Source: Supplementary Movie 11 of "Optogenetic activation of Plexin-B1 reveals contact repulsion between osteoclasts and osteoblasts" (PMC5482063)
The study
The authors ask how the receptor Plexin-B1 affects the migration of osteoblasts, the bone-forming cells. They build optoPlexin, a light-controlled version: the intracellular part of Plexin-B1 is joined to Cry2 and a fluorescent protein, and is designed to bind a membrane-anchored partner (CIB-CAAX) and cluster under blue light.

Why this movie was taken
It tests optoPlexin switched on in only one small part of a cell. The cell is from the mouse osteoblastic line MC3T3-E1 and expresses mCherry-optoPlexin and CIB-CAAX. Left: DIC, showing cell shape. Right: TIRF image of mCherry-optoPlexin in false colour (scale 1.0 to 8.0, black/purple low, red high); TIRF detects fluorescence within about 200 nm of the coverslip. Blue light (440 nm) is pulsed onto a 5 µm circle placed in a protrusion; the magenta circle seen on the DIC panel appears to mark it. The printed clock runs from -02:30 to 07:30 (min:s), apparently with zero at the start of illumination; 61 frames, so about 10 s apart. Scale bar probably 10 µm, as in the matching figure.

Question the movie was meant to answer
Does activating optoPlexin at one spot change the optoPlexin signal or the shape of the cell, and if so where and when?

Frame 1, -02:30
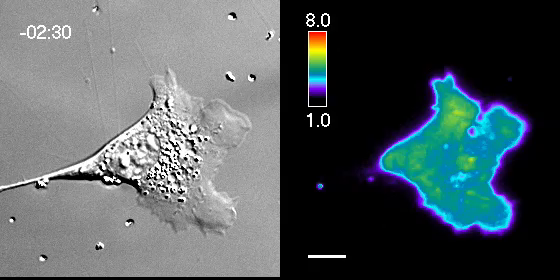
This MC3T3-E1 osteoblast is polarised before any blue light: it spreads a broad, thin front of several lobes and stays joined behind to a long, taut tail. The nucleus and a crowd of vesicles fill the thicker body, while the lamellae ahead are almost free of organelles. In such cells, Rac-driven actin assembly generally pushes lamellae outward, and RhoA-driven myosin contraction pulls them in.

From other work, Plexin-B1 is the receptor for Sema4D, a signal osteoclasts make. Its intracellular part recruits RhoGEFs that activate RhoA, and carries a GAP domain acting on Ras-family GTPases. OptoPlexin bypasses the ligand: lit Cry2 should bind CIB-CAAX at the membrane and cluster, so the experiment asks whether a local signal stays local and what the edge does there.

In the dark, optoPlexin should be mostly cytosolic. Consistent with this, mCherry fills the whole adherent footprint at low to middle values, with no strong hotspot in any lobe; modestly higher patches under the body and upper lobe probably reflect closer contact or more cytoplasm within TIRF reach. Small dim spots may be vesicles excluding the protein. The tail is nearly absent from TIRF, so most of it is probably lifted off the coverslip.

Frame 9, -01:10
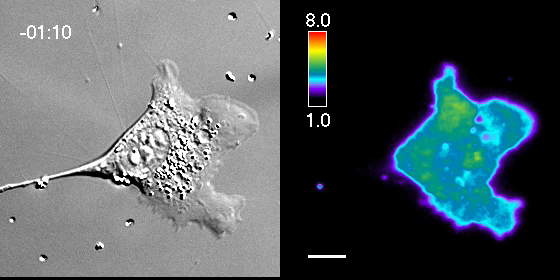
Still in the dark, the cell crawls toward its lobed front, carrying its whole body with it. Over 80 s the nucleus and the rear of the adherent footprint advance about 3 to 4 µm, while debris on the glass stays put, so this is real migration. The right-hand lobe spreads about 2 µm and fills the cleft beside its upper neighbour, the upper lobe pushes out a narrow tip, and the lower lobe extends a pointed corner. Actin assembly probably drives the front, while myosin contraction and release of rear adhesions bring up the body; the tail remains anchored.

Vesicles move into the base of the right-hand lobe, where optoPlexin signal falls in patches, supporting the idea that organelles exclude it or hold the membrane off the glass. The signal also drops modestly elsewhere, perhaps through thinning or bleaching. No optoPlexin hotspot forms, so the unstimulated baseline is an advancing front, against which any light-induced change must be judged.

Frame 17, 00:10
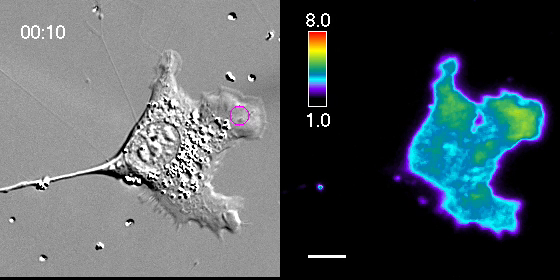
Blue light is now recruiting optoPlexin to the membrane of the right-hand lobe. Through the dark period this lobe stayed no brighter than the rest of the footprint. Its mCherry signal is modestly raised as the circle appears at 00:00, and 10 s later it is the strongest in the cell. This speed fits Cry2 binding CIB-CAAX, which takes seconds in other cells; closer contact with the glass could add to it, but would not easily explain the timing and place. The patch is roughly twice as wide as the 5 µm circle, probably because lit molecules diffuse before and after binding, or light scatters. It still stays within the lobe. The body dims slightly, a decline that began before the light.

No retraction follows yet. The lit lobe has advanced about 2 to 3 µm since -01:10, and ruffles folded its margin before illumination, so neither is a light response. The rear footprint also moves about 4 µm forward, while the lower lobe stalls and its tip thickens. Any RhoA-driven contraction would have to come later.

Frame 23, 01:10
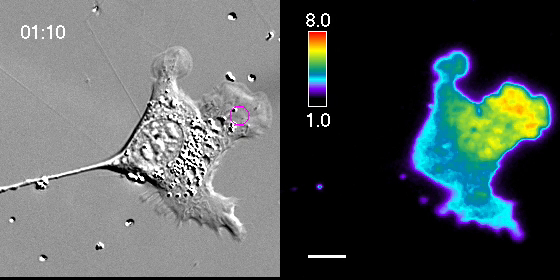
OptoPlexin keeps accumulating at the membrane, and the recruited zone now spills beyond the lit lobe. Over this minute the lobe's mCherry signal climbs from about 5 to above 6 on the scale, brightest within and just beyond the circle. The rise reaches the lobe's base by about 00:20 and the adjoining body from about 00:30, roughly 15 µm inward by 01:10. It covers the first 9 µm or so in 20 s and then slows, as expected if lit molecules diffuse before and after binding CIB-CAAX while Cry2 stays active for minutes, as it does in other cells (PMC5309899). The rear and lower lobe stay low, so the cell holds a front-to-rear gradient rather than a confined spot. The upper lobe dims, perhaps because the cytosolic pool is being drained or the lobe is thinning.

The lit lobe still does not retract: its margin advances another 1.5 to 2.5 µm. Unlit parts also change shape: the upper tip fans into a rounded lamella, while the lower lobe narrows to a point, continuing its earlier stall. Recruitment alone has therefore not stopped protrusion within about a minute; whether it is helping protrusion cannot be separated from the pre-existing advance.

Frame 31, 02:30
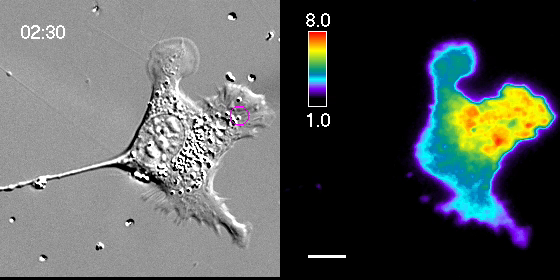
The lit lobe now stops protruding and begins to contract, about two minutes after optoPlexin recruitment started. Its smooth lamella stays broad until about 01:50, then turns ridged and jagged and reverses at about 02:00. By 02:30 the margin on either side of the tip has drawn in roughly 1 to 1.5 µm, leaving a point that has barely advanced. RhoGEF arrival is probably not the slow step: in Supplementary Movie 10 of this study, PDZ-RhoGEF joins optoPlexin at the membrane within about 20 s of light. The delay would better fit RhoA activation and myosin building tension against adhesions that still hold the tip. Neither is labelled here, and a spontaneous end to the protrusion cycle remains possible. However, the unlit upper lobe keeps spreading, by about 2 µm, which argues against a whole-cell halt, although the rear and nucleus advance only 1 to 2 µm.

OptoPlexin plateaus in the outer lobe but keeps rising in the base and adjoining body, where a patch above 7 now exceeds the lobe itself. Lit molecules are probably still spreading inward, perhaps clustering. Vesicles entering the circle coincide with a local dip, again consistent with exclusion. The lower lobe narrows and dims further.

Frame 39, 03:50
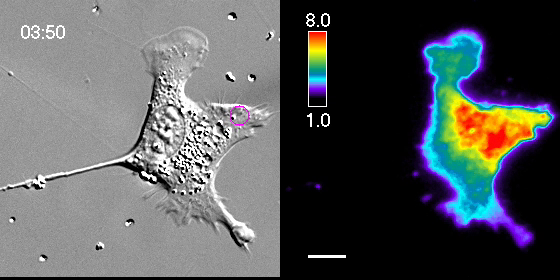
The lit lobe now retracts, well beyond the hesitant drawing-in seen earlier. Its upper margin creeps back by less than 1 µm until about 02:50, then collapses at about 5 µm/min until 03:40, pulling back up to 6 µm. Adhesions apparently still hold the tip, which barely moves, so the free edge becomes a nearly straight line between tip and body, as expected under tension. Thin fibres and dim optoPlexin spots left beyond it are probably retraction fibres still stuck to the glass. RhoA-driven myosin contraction fits this best, though loss of Rac- or Ras-dependent adhesion could contribute. In Supplementary Movie 16 of this study, myosin light chain does gather on the lit side of another cell over the same minutes.

OptoPlexin reaches the top of the scale at the lobe's base from about 03:30, so any further rise there is hidden, while the outer lobe stays near 6. Continued inward spread, clustering, or membrane compacted by contraction could explain this.

The unlit upper lobe extends about 3 µm and broadens, vesicles enter it, and the nucleus shifts that way, suggesting the cell is turning. However, the unlit lower lobe also shrinks to a stalk with a rounded end, so loss of spread area is not exclusive to the lit lobe, although its tip is not pulled back.

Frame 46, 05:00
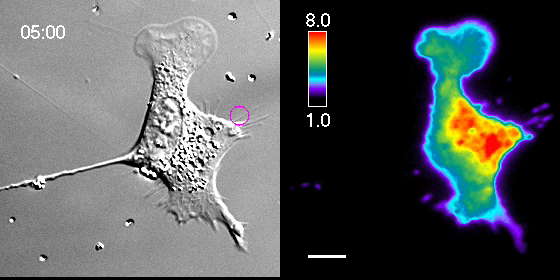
The tip's adhesions now give way, so the lit lobe retracts as a whole instead of only along its side. The tip holds until about 04:10, narrows by 04:30, then pulls back 5 to 7 µm by 05:00, mostly after 04:40, leaving fine fibres and elongated optoPlexin-bearing remnants on the glass. This hold-then-release pattern fits myosin tension exceeding what the adhesions can bear, although weakening of the adhesions themselves would look similar.

The edge has withdrawn almost out of the circle, so later light pulses reach little cytoplasm. OptoPlexin still stands near the top of the scale in the lobe's base, but this zone stops growing at about 04:30 and loses about a third of its area by 05:00, as lit cytoplasm leaves the circle. The signal rises modestly in the rear body and the neck of the upper lobe as it probably diffuses there.

The upper lobe still fans out by 2 to 3 µm, so this weaker spread does not stop protrusion there and the cell increasingly favours that front. The unlit lower process thins, continuing its earlier decline.

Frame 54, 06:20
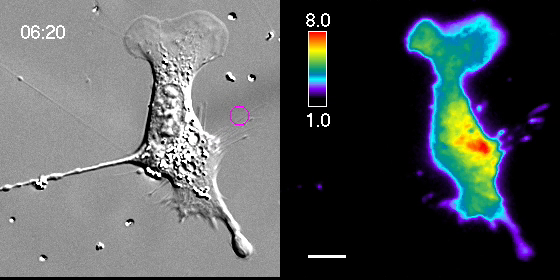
The retracting lobe has now pulled itself out of the light, and the optoPlexin signal it built fades further. The cell edge clears the circle by about 05:20 and withdraws about 6 µm overall, fastest between 05:30 and 05:50 and then slowing, leaving optoPlexin-bearing remnants on the glass. Over the same period the zone near the top of the scale shrinks to a small patch at the old lobe base, while the surrounding body falls to about 6. With no cytoplasm under the pulses, Cry2 reverting to its dark state, which takes about 5 minutes in other cells (PMC5309899), along with diffusion, probably drains the membrane pool; contraction lifting the body off the glass could contribute.

The retraction continuing, and even quickening, after the light is lost suggests that downstream contractility persists, or that remaining adhesions release in turn.

The upper lobe broadens by about 3 µm on each side, and the nucleus moves about 3 µm into its neck, strengthening the evidence for turning. The lower process lengthens by about 2 µm and swells at its tip, perhaps from cytoplasm squeezed in by the contracting body.

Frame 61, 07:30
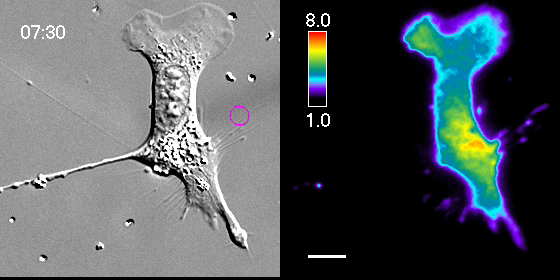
The cell has now committed to the unlit upper lobe, and the former lit side behaves as flank and rear. The nucleus moves about 5 µm toward this lobe, its fastest travel so far, and vesicles follow into the widening neck, while the lobe's leading edge gains only about another 2 µm and its left corner ruffles and draws in slightly. The body is therefore catching up with the new front. Actin assembly probably leads, with contraction bringing up the body.

The old lit lobe barely retracts further, so its tension has probably relaxed or reached a balance. OptoPlexin at its base holds between 7.5 and 8 until about 07:00, then falls below 7, as expected if Cry2 is reverting without new light. It remains the cell's brightest site, so recruitment outlasts the retraction.

The rear margin pulls in, leaving retraction fibres, and the lower process shortens by 2 to 3 µm as its end shrinks, so the swelling there was transient and its cytoplasm may be draining back. Local optoPlexin plausibly redirected the cell, but one cell whose upper lobe was already advancing cannot prove it.

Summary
Plexin-B1 normally carries Sema4D signals; optoPlexin replaces the ligand with light, so lit Cry2 binds CIB-CAAX and concentrates the receptor's intracellular part at the membrane. Before illumination this osteoblast crawled toward a lobed front, with no optoPlexin hotspot. By 00:10 the lit lobe was the cell's brightest site. Recruitment then spread about 15 µm inward by 01:10, slowing as diffusion would, while the lobe kept advancing for about two minutes. Its margin reversed at about 02:00 and turned jagged, its upper side collapsed mostly between 02:50 and 03:40, and its tip let go between 04:10 and 05:00, leaving retraction fibres. RhoA-driven myosin contraction is the likely cause but was not labelled here. The edge left the circle by about 05:20, and optoPlexin faded at the old lobe base, as expected if Cry2 was reverting. Meanwhile the unlit upper lobe kept broadening, and by 07:30 the nucleus and vesicles had moved toward it, so the cell had turned.

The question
The movie answers partly. The effect on optoPlexin is clear: signal rises in the lit lobe within about 10 s (00:10), spreads inward by 01:10, and reaches the top of the scale in the base, beyond the circle, from 03:30, widest at about 04:30. The shape change is also clear: the lit lobe stops advancing at about 02:00 and has retracted by 05:00, while the unlit upper lobe spreads. Cause is less certain. The lower lobe, also unlit, stalled before light onset and later narrowed to a stalk, and the upper lobe was already extending. This is one cell, without a control in the same movie. Other movies of the study help: in Movie 12 another cell turns away from its lit side, while in Movie 13, whose condition is not printed, the lit lobe gains optoPlexin without collapsing. Light and recruitment therefore need not cause collapse by themselves, and optoPlexin signalling is the probable, not proven, cause here.

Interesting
Reversal lags recruitment by about two minutes, and the tip holds after the side collapses. PDZ-RhoGEF joins optoPlexin within about 20 s in Movie 10, and direct recruitment of a RhoGEF raises contractility within tens of seconds in other cells (PMC5309899), so the delay probably lies further downstream. In Movie 16 myosin light chain gathers on the lit side over about five minutes, so tension may have to build against adhesions. I am confident of the sequence, less so of the cause. RhoA and paxillin reporters in one cell, with and without ROCK or myosin inhibition, would test it.

OptoPlexin ends up strongest at the lobe's base, outside the circle, and stays there after the edge leaves the light. Diffusion, clustering or membrane compaction could explain this. The pattern is clear, the mechanism a guess. A membrane-only marker, photobleaching recovery, and a Cry2 mutant with altered clustering (PMC5601944) would separate these.

The upper lobe expands as the lit lobe retracts, and its left corner carries raised optoPlexin at 07:30 yet has barely drawn in. Lobes may compete for actin or membrane tension, and retraction may need a threshold dose. Confidence is low, since this lobe was already growing. Illuminating different lobes at graded doses, with Rac and tension reporters, would test both.

